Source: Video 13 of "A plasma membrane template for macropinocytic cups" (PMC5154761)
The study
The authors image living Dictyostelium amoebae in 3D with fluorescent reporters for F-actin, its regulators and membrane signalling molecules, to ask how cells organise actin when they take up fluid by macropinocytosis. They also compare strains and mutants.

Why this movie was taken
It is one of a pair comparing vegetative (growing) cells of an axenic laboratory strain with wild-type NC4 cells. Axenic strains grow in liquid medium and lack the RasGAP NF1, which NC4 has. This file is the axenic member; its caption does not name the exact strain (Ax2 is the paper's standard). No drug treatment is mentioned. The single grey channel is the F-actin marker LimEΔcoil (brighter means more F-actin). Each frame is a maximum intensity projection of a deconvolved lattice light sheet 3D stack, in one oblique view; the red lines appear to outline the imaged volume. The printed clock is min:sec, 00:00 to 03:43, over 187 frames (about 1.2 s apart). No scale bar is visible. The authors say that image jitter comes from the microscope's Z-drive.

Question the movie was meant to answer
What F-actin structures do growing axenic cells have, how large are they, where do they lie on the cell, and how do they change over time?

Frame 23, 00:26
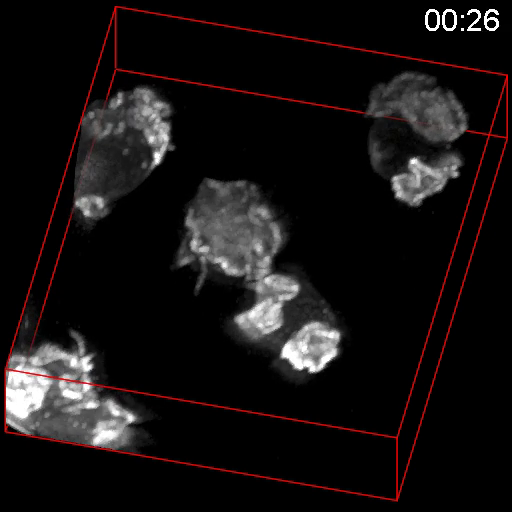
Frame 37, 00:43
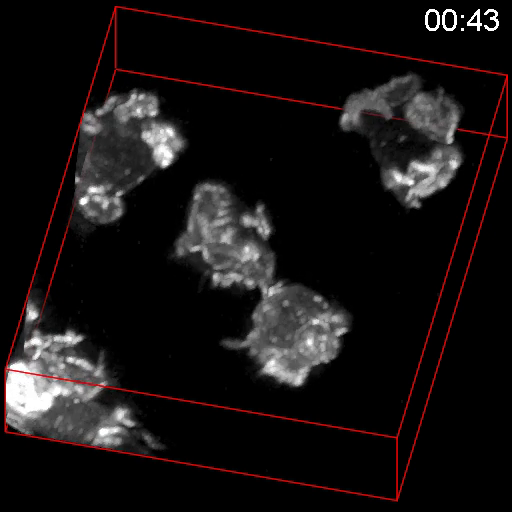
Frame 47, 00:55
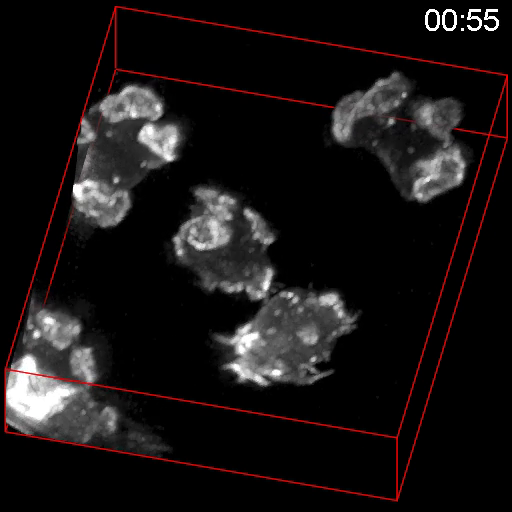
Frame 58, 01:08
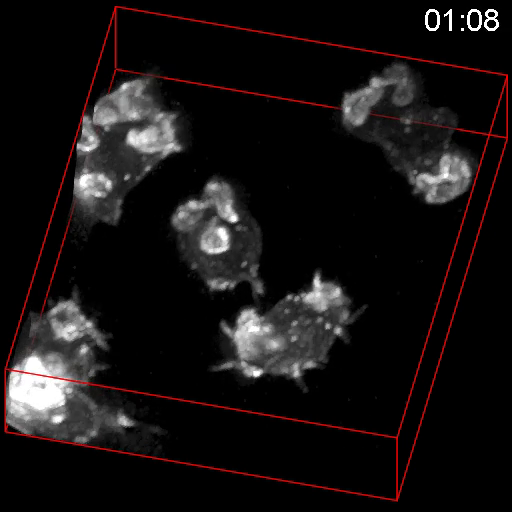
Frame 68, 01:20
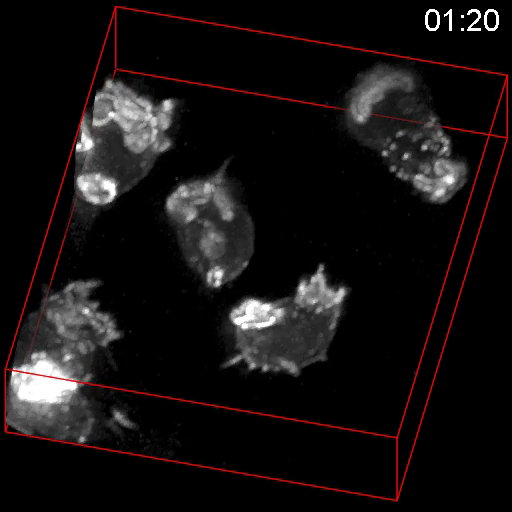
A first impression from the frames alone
Ruffle loss repeatedly follows cell-cell contact. Seen: the neighbour and central cell touch or overlap by 00:25, and from about 00:28 the neighbour's ring and dumbbell break into puncta. They meet again around 02:07-02:13. By 02:19-02:26 the neighbour's contact-facing lobes shrink, puncta appear, and the body becomes smooth. After the lower edge cell's sheet reaches it near 02:45-02:49, its contact-side bar shrinks to a spot by 02:57 while ruffles grow elsewhere. Inference: contact may switch off or displace signalling patches, a contact inhibition of macropinocytic ruffling. Against this, the four-patch cell disperses with no visible contact, and the central cell keeps a bright contact ruffle to about 02:20. The notes raised contact as a trigger for the first event only and did not connect the three.

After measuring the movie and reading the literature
Ruffles vanish with or without a touching neighbour
An amoeba that seemed to lose its drinking ruffles whenever it touched a neighbour was probably just closing or withdrawing them in the normal cycle: two untouched cells in the same movie lost theirs too, and another view of the same cell shows the cell bodies still apart during its first loss.

Growing axenic Dictyostelium carry large actin-rimmed cups that drink fluid. The first reader saw one cell lose its cups after meeting others and suggested that contact switches them off.

The count goes against it. Of five projected contact onsets, one was followed by a clear net loss; two cell-onsets were followed by a gain in the partner and one by a gain in the neighbour. The decisive experiment, many cells aligned to first touch in full 3D, cannot be run from these files.

The losses themselves are real. Large bright patches fall from 0.50 to 0.06 of the neighbour's area between frames 24 and 36, recover to 0.50 by frame 90, and fall to 0.16 by about frame 140. They survive other thresholds and are not repeated frames.

Their order is inconsistent. In event 1 the near side goes first. In event 2 the far side goes first, starting before steady contact, and the contact side follows only after frame 110. In event 3 one bar shrinks to a spot while the whole cell gains ruffles. Two of the four large losses I scored are in other cells: top-right (0.41 to 0.04) with no neighbour near, and top-left (0.45 to 0.08) with none touching when its fall starts. One of six shift tests gives p=0.04; the rest are 0.08-0.27.

The paper's Video 1 appears to show the same cell on the same clock in three views (r=0.82 at zero lag). It is not a replicate, but it tests the first contact. In the top view the cell bodies stay 32-97 pixels apart, against a cell about 300 wide, wherever both are visible up to 00:42. They close to about 20 pixels only at 00:44-00:46, after half the patch area has gone at about 00:34. The front view overlaps, but a gap in one view separates the bodies. A thin filament may bridge them, and this test cannot exclude it. Event 2 could not be tested this way.

During both events rounded lobes shrink inside the cell outline. I infer closing cups; no membrane or fluid marker tests it, and the trigger is unknown. A basal actin layer also grows late in event 1.

The source paper says ruffles close or regress and basal waves suppress other structures. Lutton 2023 reports domain lifetimes of 30-130 s, with closure or fading. The figures and supplement opened contain no contact analysis. Ordinary cup turnover is enough, in the three cells scored; a filopodial effect in one event is not excluded.

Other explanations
(1) Contact, perhaps filopodial, triggers local loss (about 6%). For: near side first in event 1; late contact-side fall in event 2; p=0.04 once. Against: 1 of 5 onsets followed by clear loss; far side first in event 2; net gain in event 3; CEN gains at 2 of 2 onsets (its early baseline is less reliable); TR and TL lose without visible contact.
(2) A growing basal actin layer suppresses dorsal cups in event 1. For: Video 1 shows such a layer at 00:34-00:56 as cups vanish; the paper says basal waves suppress other large structures. Against: only one event, and the near cups are already shrinking at 00:27-00:32 before the layer is prominent. May act together with normal closure; cause untested.
(3) Bleaching or light damage. Against: NEI, TR and TL patches recover.
(4) Display scaling or repeated frames. Against: ratio metric, no duplicates.

Tests the claim needs: many cells aligned to first touch in full 3D stacks against shifted times (not possible: one movie, five onsets, projections only); Ras/PIP3 reporters during contact and adhesion mutants (not available).

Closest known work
Nearest opened: PMC7614961 (Lutton 2023; passages opened): in Dictyostelium, PIP3 domains of cups last 30-130 s, cups close at lip or base, or fail by fading. Same structures and timescale; differs in using PIP3 and other reporters and larger samples; no contact trigger in the passages read.
PMC5154761 (source; passages opened): the same losses by closure or regression.
Not opened, abstract openings only: PMC7616836 (stalled-wave review), PMC7213982 (contact following locomotion in a Dictyostelium mutant), PMC4761371 (contact inhibition of locomotion review).
Left as new: nothing established. A contact effect on cups was not found in the results of the searches, but the data here do not support one.

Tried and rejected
First automated gap in Video 1: unstable because dim parts of the same cell split off; replaced by a gap to objects entering from the crop edge, four thresholds. The same test for event 2: not usable, the cell touches the crop edge. Video 1 as an independent control: rejected, apparently the same cell. Video 3 metric before about frame 50: jumps, not used; its fall to about 0.15 at frames 217-247 agrees with the images. Main-movie segmentation of CEN and TL after about frame 141: merges cells, not used. CEN's early baseline is unreliable because actin covers much of the cell. Video 12 not scored.

